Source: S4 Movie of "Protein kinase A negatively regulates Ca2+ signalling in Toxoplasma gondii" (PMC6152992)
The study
The authors study PKAc1, a cAMP-dependent kinase of Toxoplasma, a parasite that lives inside host cells. They put its gene under a promoter that is shut off by the drug anhydrotetracycline (ATc), and compare the behaviour of parasites with and without the kinase.

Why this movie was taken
It is one of two example movies of PKAc1-depleted parasites; companion movies show the parental strain with and without ATc, and the knockdown strain without ATc. Here knockdown tachyzoites (the motile, fast-growing form) were treated with ATc overnight, spun down onto human foreskin fibroblasts and filmed live. Single panel, transmitted light, grey only; no fluorescent marker is shown. The printed clock runs from -30 to 119 s over 299 frames, about 0.5 s per frame; the caption does not say what time zero marks. No scale bar in the frames.

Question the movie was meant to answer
How do parasites depleted of PKAc1 behave when they meet host cells, and does anything happen to the host cells during filming?

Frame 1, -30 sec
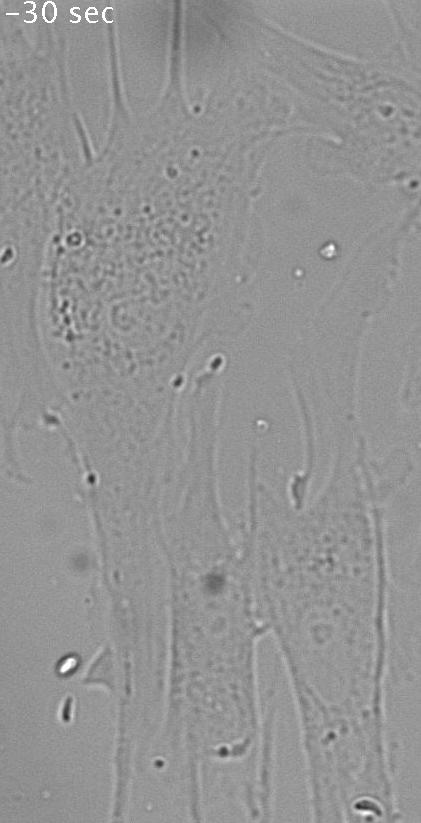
Two cell types meet here: human foreskin fibroblasts, spread thin and flat, and *Toxoplasma* tachyzoites, which must enter such cells to multiply. A tachyzoite normally glides on an actin-myosin motor, using adhesins secreted from its micronemes, organelles at its front end. Calcium and cGMP signalling drive that secretion. The parasite then pushes through a tight ring-shaped junction into a vacuole made largely from host membrane, and there it must stop moving and begin to replicate. Leaving later reverses this programme: motility resumes and secreted perforin-like protein helps breach membranes. PKAc1, which responds to cAMP, could help set the switch between these states. Overnight ATc should have depleted it, so the film tests whether the parasites still attach and enter, whether they then settle, and whether the host survives the encounter.

For now the fibroblasts look intact. They remain spread, with smooth edges, granular organelle-rich cytoplasm and faint nuclei containing nucleoli. Several small, refractile, crescent or oval bodies on or beside them are probably tachyzoites, including a clear crescent over one fibroblast; some of the rounder dark bodies could be debris or host granules. A single frame cannot show which are gliding, or whether any is already inside, and no invasion or host damage is evident yet.

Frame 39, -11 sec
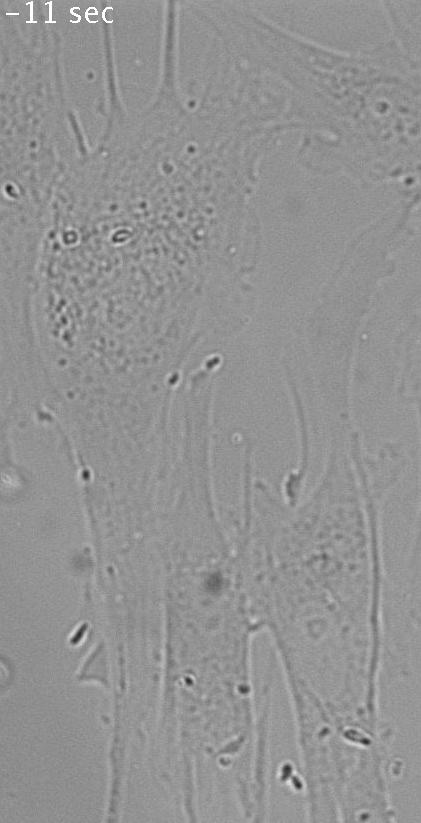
Most tachyzoites here are probably still being delivered by the medium rather than gliding. A bright, refractile parasite sweeps from beside one fibroblast up onto the large granular one, slowing steadily and losing its glare, as expected if it sinks into slower fluid near the cell surface. Taking a tachyzoite as about 7 µm long, it begins at several µm/s, faster than typical gliding, and out-of-focus particles stream the same way.

Parasites already low down creep in that direction too. One pivots past a triangular extension of a fibroblast edge without staying, and the crescent noted earlier turns and moves along its host, so it is still outside. This shared heading, with tumbling, suggests loose contact and rolling in residual flow; some gliding could be hidden within it. Stable attachment presumably requires more microneme adhesin at the parasite surface. A few bodies stay put, but whether they are attached parasites or debris is unclear.

The fibroblasts remain spread and granular, with no entry or damage visible.

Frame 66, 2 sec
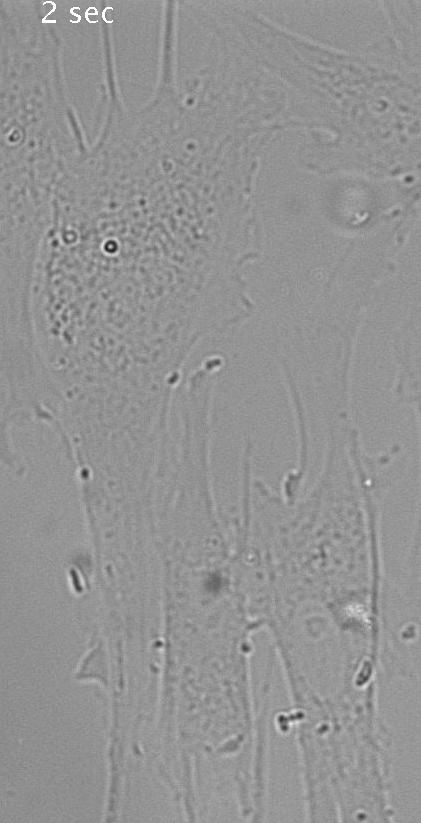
One tachyzoite has now gained a firm hold on its host, on the large granular fibroblast. It first turns while lying flat, then by about -4 s it tips up, so its outline shrinks from an elongated oval to a compact dark-rimmed ring. It then stays in that spot for some 6 s. Standing on end suggests anchorage by one pole, probably the front, where secreted adhesins bind the host before a junction forms. Upright twirling on the rear end is an alternative, because polarity and spin cannot be resolved here. No constriction or progressive entry shows, so this is attachment rather than proven invasion.

Its neighbours make the hold meaningful: single tachyzoites and even a small clump keep drifting the same way at roughly 1 µm/s, some tumbling, as if still carried by flow. Overnight ATc therefore has not abolished stable attachment, if depletion worked. The host cell remains spread and granular beneath the anchored parasite.

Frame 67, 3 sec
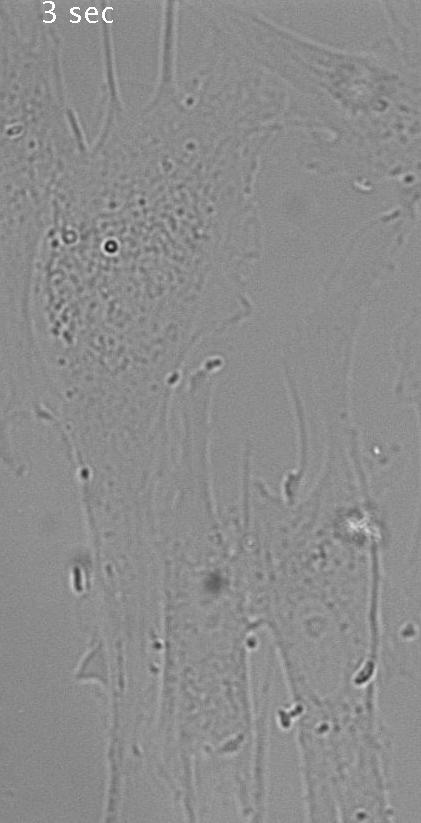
Two tachyzoites now hold their places on the fibroblasts while the medium keeps streaming past, which strengthens the case for real adhesion. The upright parasite on the large granular fibroblast has not shifted or narrowed, so it still shows attachment without visible entry. A crescent-shaped tachyzoite by the long edge of another fibroblast turns by roughly 15 degrees without advancing. It is probably held loosely by a patch of adhesin and rocked by flow; an early gliding turn is possible, but one small rotation cannot separate the two.

The flow itself is plain: a blurred floating clump above that same fibroblast crosses about 20 µm or more (again using 7 µm per parasite), while the small clump near the cell surface moves only about 1 µm in the same direction. Such steep slowing near the surface helps parasites make contact.

The fibroblasts keep their edges and spread shape, with no sign of injury.

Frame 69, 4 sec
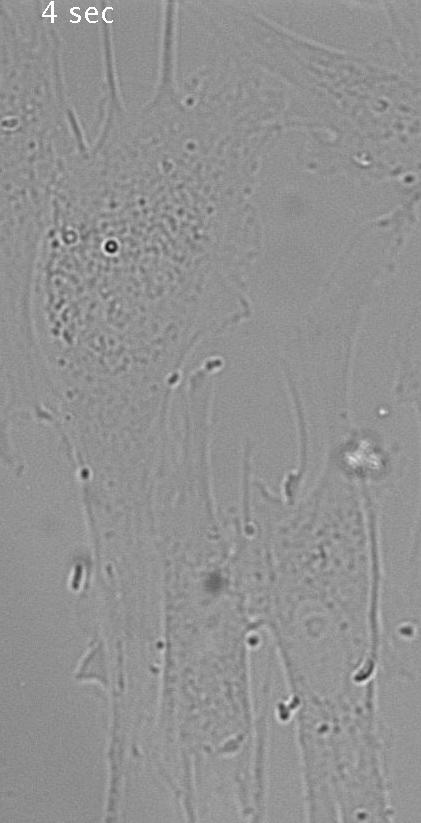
The two tachyzoites holding onto fibroblasts keep their grip, but neither makes visible progress into its host. The upright one on the large granular fibroblast neither shifts nor narrows. The crescent beside the long fibroblast edge tilts a few degrees further while staying in place, so its hold still allows pivoting. A small turn without advance fits rocking on a loose adhesin contact better than productive gliding, although a slow motor-driven turn remains possible.

The medium still supplies most of the movement: the floating clump travels roughly 15-20 µm, using a 7 µm parasite as the scale, while the small clump near the cells tumbles and creeps only about 2 µm the same way. The clump's apparent pause before its jump probably reflects a repeated frame, not interrupted flow.

The fibroblasts remain spread with continuous edges. Contact with these parasites, probably PKAc1-depleted, has so far caused no visible host injury.

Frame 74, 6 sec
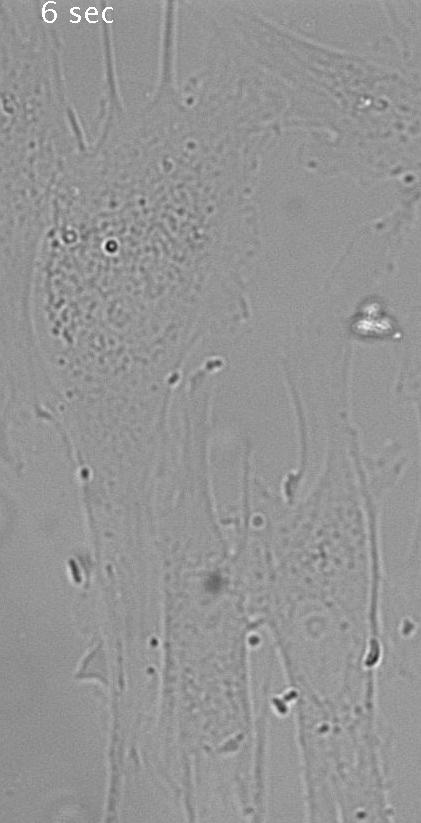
The crescent tachyzoite beside the long fibroblast edge has stopped merely pivoting and now advances. It travels about 4-5 µm in under 2 s (7 µm parasite as scale), roughly along its own long axis, while swinging into line with the host edge. That speed and curved, lengthwise path fit actin-myosin gliding on secreted adhesins, and it outpaces the small clump nearby, which creeps only 1-2 µm. But its course still matches the flow, so sliding on a weakening hold remains possible. This weakens my earlier preference for passive rocking.

On the opposite side of the field, a rod-shaped parasite beside another fibroblast swings through some 35-40 degrees with little net travel, which either flow or its motor could cause. The upright parasite on the granular fibroblast still holds its place without visible entry, while the floating clump streams past at about 20 µm/s. The fibroblasts remain spread and undamaged.

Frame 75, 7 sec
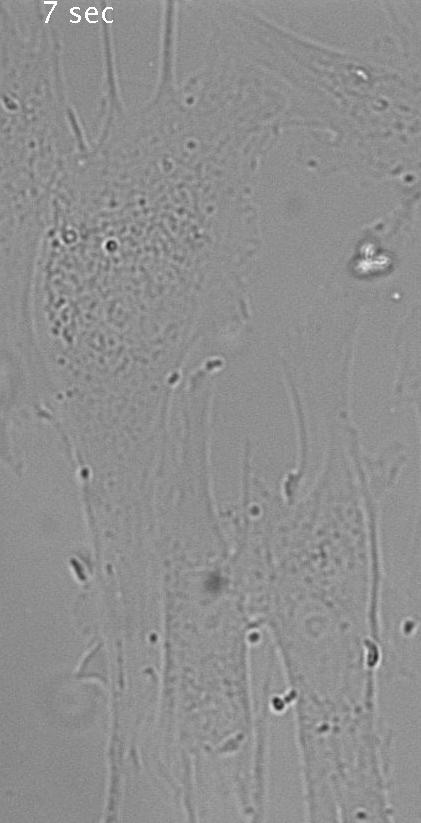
The upright tachyzoite on the large granular fibroblast has begun to shrink where it stands. It keeps its position, but its dark outline covers about a sixth less area than a second earlier and its bright surround fades. A parasite sliding end-first into its host would lose its outline this way, so entry may be starting; sinking or tilting could look alike, and no constriction resolves.

The crescent tachyzoite beside the long fibroblast edge has halted after its brief advance. It now turns slightly in place, so its hold persists but gives no sustained travel. Stop-and-start movement is common in *Toxoplasma* gliding, yet an adhesin contact that slipped and caught again would look the same. The pause therefore weakens the case for gliding that I made from its short run, without excluding it.

The rod-shaped parasite across the field pivots roughly another 10-15 degrees with little net travel, as if tethered at one point. Flow continues past them all: the floating clump moves about 15 µm (7 µm parasite as scale). The fibroblasts remain spread and undamaged.

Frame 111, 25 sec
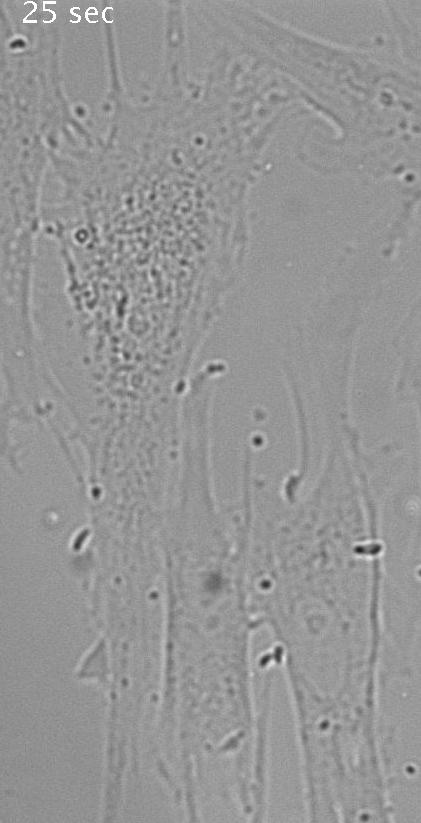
The anchored tachyzoite has probably driven itself into the large granular fibroblast, and that host now begins to collapse. Between 7 and 9 s its upright outline shrinks on the spot to a small dark dot and loses its bright halo, while a faint elongated body extends from that dot among the host granules. Its rear follows at 10-11 s, and by 13 s it lies about 9-10 µm away (7 µm parasite as scale), against the flow, which points to its own motor. Passage at one point fits invasion, which takes only seconds in other work (PMC5101828), but no constriction resolves, so entry is inferred.

It then nearly stalls. From about 13-14 s granules at the host's nearer flank shift inward, and deeper ones follow by 15-16 s. By 25 s that side has retracted several micrometres, leaving strands at its old margin, while fibroblasts farther off stay spread. Such local timing suggests this parasite wounded its host. Calcium entering through a breached membrane could drive actomyosin contraction, perhaps with perforin-like protein still being secreted without PKAc1. No exit is visible.

The crescent beside the long edge travels downstream while swinging broadside, so flow-driven rolling now fits better than gliding.

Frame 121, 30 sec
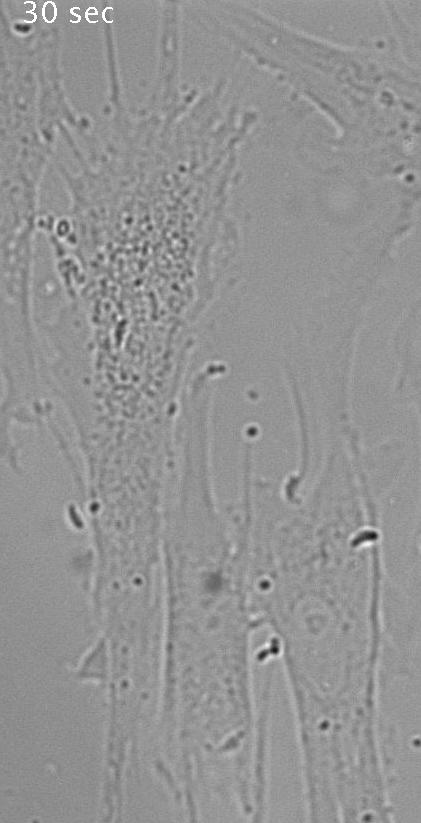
The large granular fibroblast is losing its grip on the dish and recoiling, so the collapse goes beyond a tightening of its cytoplasm. Its broad arm toward the neighbouring fibroblast pulls in, leaving a spiky margin by 30 s; the tapered points are probably retraction fibres held at remaining adhesions. The granular region narrows and its contents shift together by roughly 7 µm (parasite scale) toward the cell's long, still-anchored tail. That is opposite to the creep of loose parasites, so tension within the cell, rather than flow, must drive it.

The parasite suspected of causing this moves with the surrounding granules and a nucleolus-like ring, so it is being carried, not gliding. This fits a parasite inside or firmly bound, but proves neither; no exit shows. The neighbouring fibroblasts stay spread, which supports a local wound. Calcium-driven contraction remains my guess, since calcium is not measured here. Elsewhere, two crescent tachyzoites swing and creep downstream, still consistent with rolling.

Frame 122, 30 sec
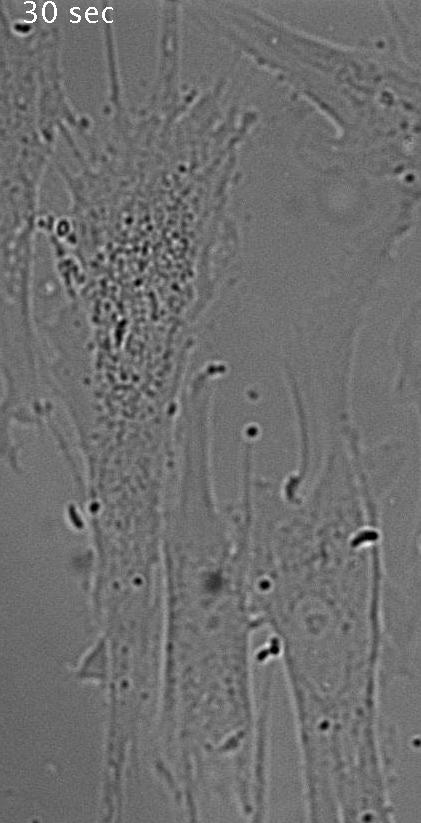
This picture repeats the previous one, so no time passes in which either cell type could have changed. The large granular fibroblast shows the same retracted margin with its spiky fibres still anchored, the suspected parasite keeps its place among the granules, and the crescent at the long fibroblast edge keeps its position and angle because they are the same image.

The parasites and granules look darker only because the contrast of the whole image shifted, so this is not a sign of entry, rounding or death. The stillness tells us nothing about whether the host's recoil has paused or whether any parasite has gained a firmer hold. The local-wound explanation is neither strengthened nor weakened.

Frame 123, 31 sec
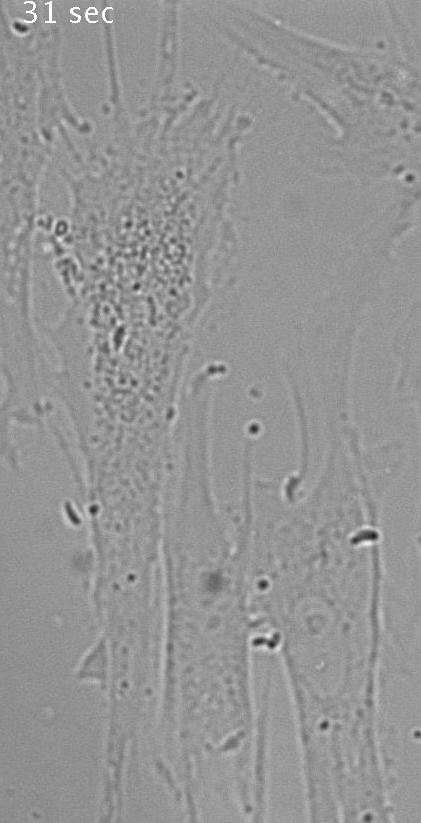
The large granular fibroblast is still recoiling. In about a second its granules and the nucleolus-like ring shift together by about 1 µm (7 µm parasite as scale) toward the anchored tail, and a spiky tip on the retracted margin follows. The cluster of bodies along its opposite edge and the neighbouring fibroblast's tip stay put, so the movement belongs to this cell rather than the stage. Such block-like displacement fits actomyosin tension dragging a connected cytoplasm as adhesions yield.

The suspected parasite keeps its angle and its place among the granules, so the host is carrying it. It has not left, but whether it lies inside or is bound on top remains unresolved.

Outside, the small clump tumbles and creeps about 2 µm the other way, with the flow, while the crescent beside the long edge hardly moves. The neighbouring hosts remain spread.

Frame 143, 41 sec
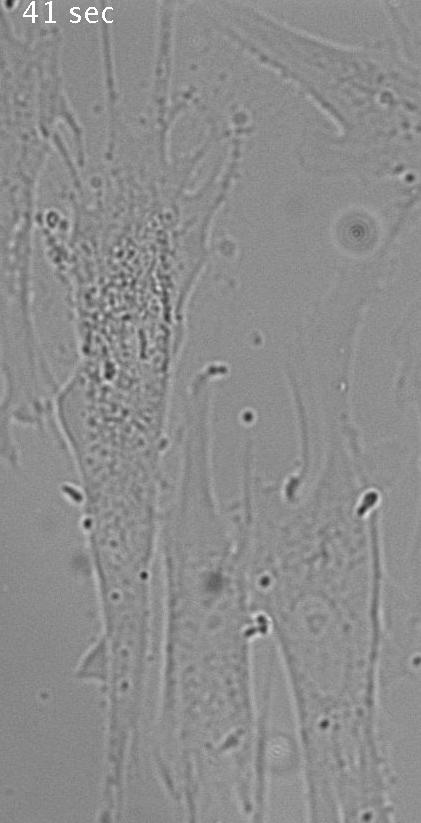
The wounded-looking fibroblast now retracts on both flanks, and its body becomes a narrower, tense band. Its granules and the suspected parasite move together another 9 µm or so toward the anchored tail (7 µm parasite as scale). They slow toward the end, as would happen if stored tension were running down or the remaining adhesions were taking more load. One margin straightens and thickens early. The opposite margin changes abruptly between about 37 and 39 s, when its rounded lobe gives way to taut segments meeting at a sharp corner. This edge has probably torn from some adhesions and is held at a surviving one.

The suspected parasite looks shorter and more compact, probably from tilting, but it stays among the granules and does not exit.

Outside, crescent tachyzoites at two host edges turn and creep about 5-9 µm downstream, still consistent with rolling. The neighbouring fibroblasts remain spread, so the injury is still confined to one cell. Contact with tachyzoites alone has not caused collapse.

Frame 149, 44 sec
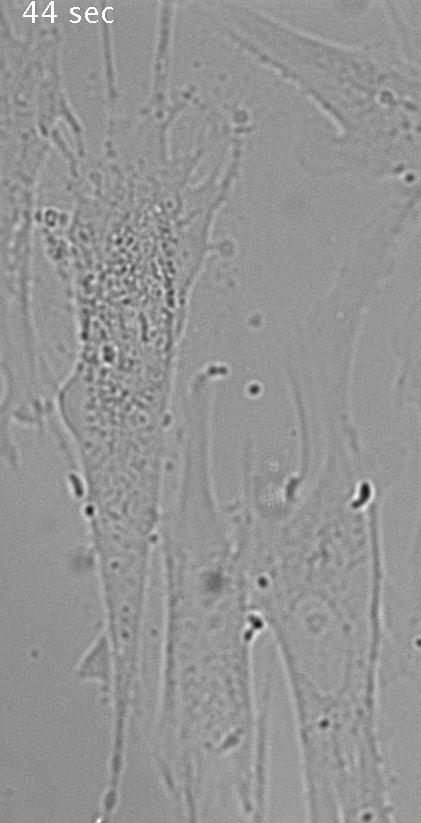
The collapsing fibroblast now loses its hold at the tail, so the anchor that its contents had been pulled toward is giving way. Its granules reverse course and move away from the tail, slowly at first and then faster. Those in the main granular region travel about 5 µm (7 µm parasite as scale), while inclusions nearer the tail travel roughly 10 µm. The tail narrows to a cord with a bead-like swelling. This gradient fits elastic recoil from adhesions slipping or tearing at that end, and the sharp corner on one flank barely moves, so an adhesion there probably still holds. Flow runs the same way and may assist, but would not by itself explain the gradient.

The slowing I noted at 41 s therefore did not mean the tension was spent; the adhesions were probably bearing it.

The suspected parasite rides with the granules and does not exit. Tachyzoites at two host edges swing nearly in place, and the neighbouring fibroblasts remain spread.

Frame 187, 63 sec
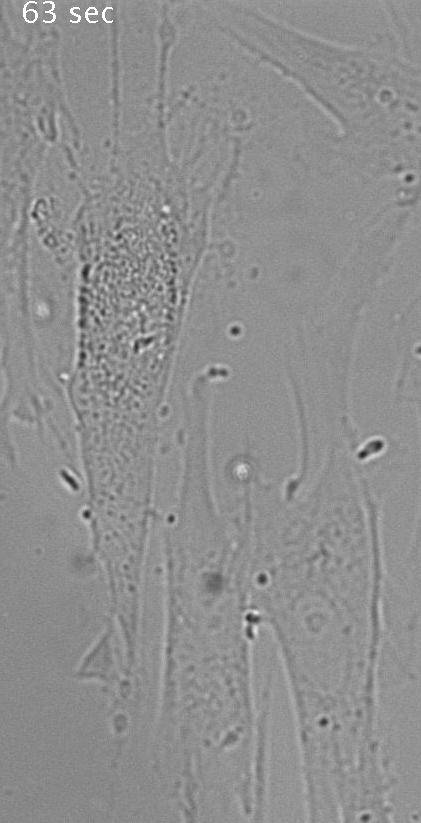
The suspected parasite now moves on its own within the outline of the collapsed fibroblast, while the host's recoil winds down. From about 44 to 52 s it turns steadily through some 50 degrees and its outline lengthens again as it comes to lie more across the cell, yet it hardly travels. A rod-like inclusion beside it keeps its angle, so recoil is not turning it. From about 60 s it swings further and travels roughly 6 µm across the cell by 63 s (7 µm parasite as scale), without a matching shift of the granules. About 2 µm/s matches the peak speed of tachyzoites moving through gel (PMC3906025), so its motor is probably running. If it is inside, it has failed to settle, as loss of PKAc1 might cause, but its depth is unresolved and no exit shows.

The host's beaded tail shortens by about 18 µm, fast in the first few seconds and then ever more slowly, as expected of released elastic tension damped by the cytoplasm. The sharp corner on its flank flattens late, so that adhesion is probably yielding too.

Outside, one crescent pivots and creeps downstream, still compatible with flow. The neighbouring fibroblasts remain spread.

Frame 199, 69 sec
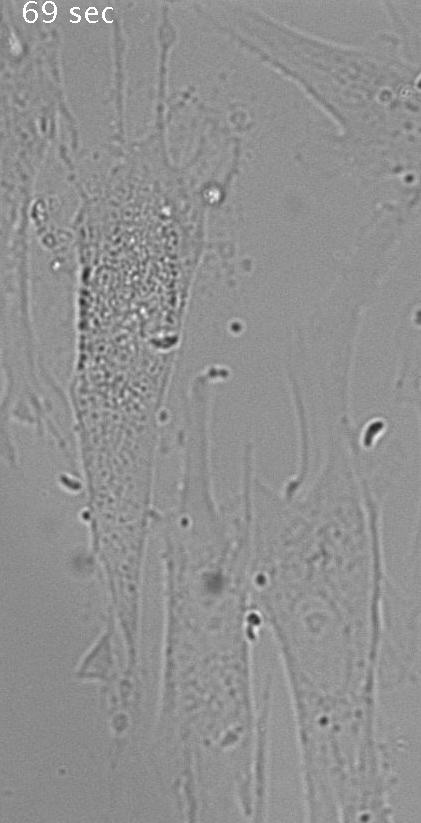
The parasite within the collapsed fibroblast's outline is moving under its own power toward the cell's flank. From 63 to about 68 s it swings crosswise and creeps only 2-3 µm, then advances nearly 3 µm in the last second (7 µm parasite as scale), putting one end at or near the margin. The surrounding granules stay put and the medium flows at right angles to this path, so neither host recoil nor flow explains it, which strengthens the case for gliding. Its outline also becomes darker with a bright rim, more like the parasites outside. It may be starting to emerge, or may simply have tilted or risen in focus; it has not cleared the host edge.

The host's tail and flanks hardly shift, so its released tension is probably largely spent. Outside, two crescents rock back and forth with little travel. Reversals fit loosely tethered parasites better than free rolling, though active spinning is possible. The neighbouring fibroblasts remain spread.

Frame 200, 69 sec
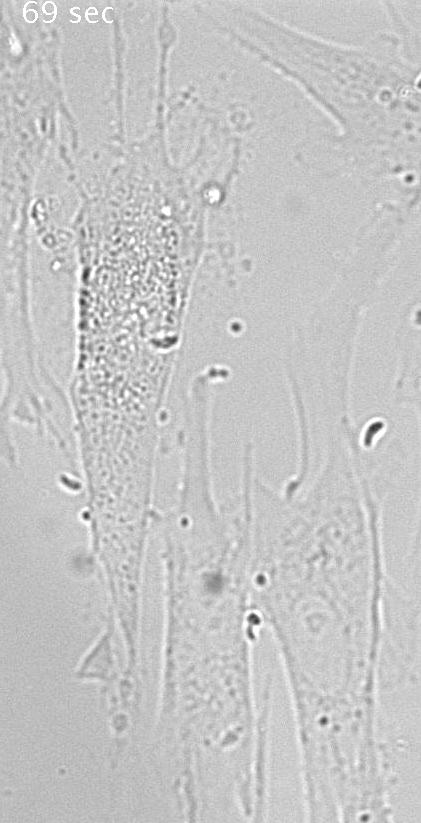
This picture repeats the previous one, so no time passes in which the parasite or the fibroblasts could have changed. The suspected parasite still lies crosswise among the granules with one end at or near the collapsed host's flank, and no part of it has cleared the margin; its stillness is not a pause and says nothing about its motor.

The whole image has brightened, so the sharper-looking granules and parasite rim do not indicate further host damage or emergence. Whether the parasite is inside or on top of the host remains unresolved, and the neighbouring fibroblasts look as spread as before.

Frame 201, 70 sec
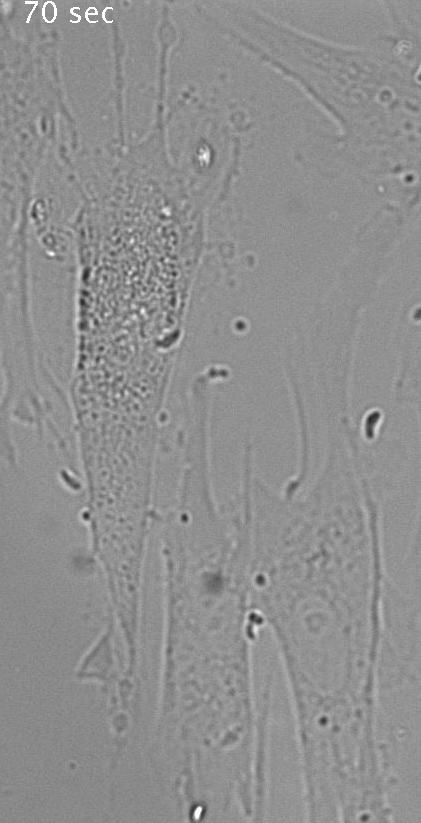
The suspected parasite is still active within the collapsed fibroblast's outline, but it is now turning along the host's flank rather than pushing straight across it. It swings by roughly 20 degrees, with its outer end moving about 2 µm along the margin (7 µm parasite as scale) while its inner end shifts much less. The surrounding granules stay put, so host recoil is not turning it. A motor-driven parasite deflected by the host's edge would behave this way. However, this turn, unlike the earlier crosswise advance, runs with the flow, so medium could be pushing an exposed end. No part has clearly crossed the margin.

Outside, the crescent beside the long fibroblast edge turns by a similar amount and shifts about 2 µm downstream, consistent with a loose hold in flow. The host's tail and flanks hold their places, and the neighbouring fibroblasts remain spread.

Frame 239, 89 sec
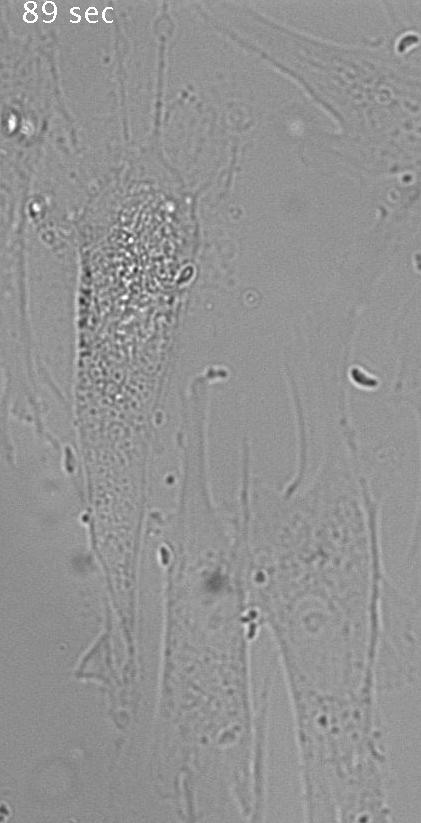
The suspected parasite makes a fast run along the flank of the collapsed fibroblast, then stops with one end at the margin. It swings nearly parallel to the edge by about 74 s and covers roughly 10 µm between 76 and 79 s (7 µm parasite as scale), some 6 µm of it in the last second. It then swings outward by about 40 degrees, so that its outer end abuts the host's edge, and from about 82 s it hardly moves. Nearby granules do not travel with it, so host recoil is not carrying it. Gliding is likely, but the burst runs downstream and exceeds the 2 µm/s or so reached in gel (PMC3906025), so flow or a slipping hold probably helped. Its halt while medium still streams implies a renewed hold or a barrier. Its rim now stands out around a brighter centre, hinting that it is shallower or partly outside, but it has not clearly crossed the margin.

Elsewhere, a tachyzoite sinks from fast flow, slowing to almost rest at a neighbouring fibroblast's edge. The nearby clump rocks as if tethered. Host recoil is nearly over, and the neighbours remain spread.

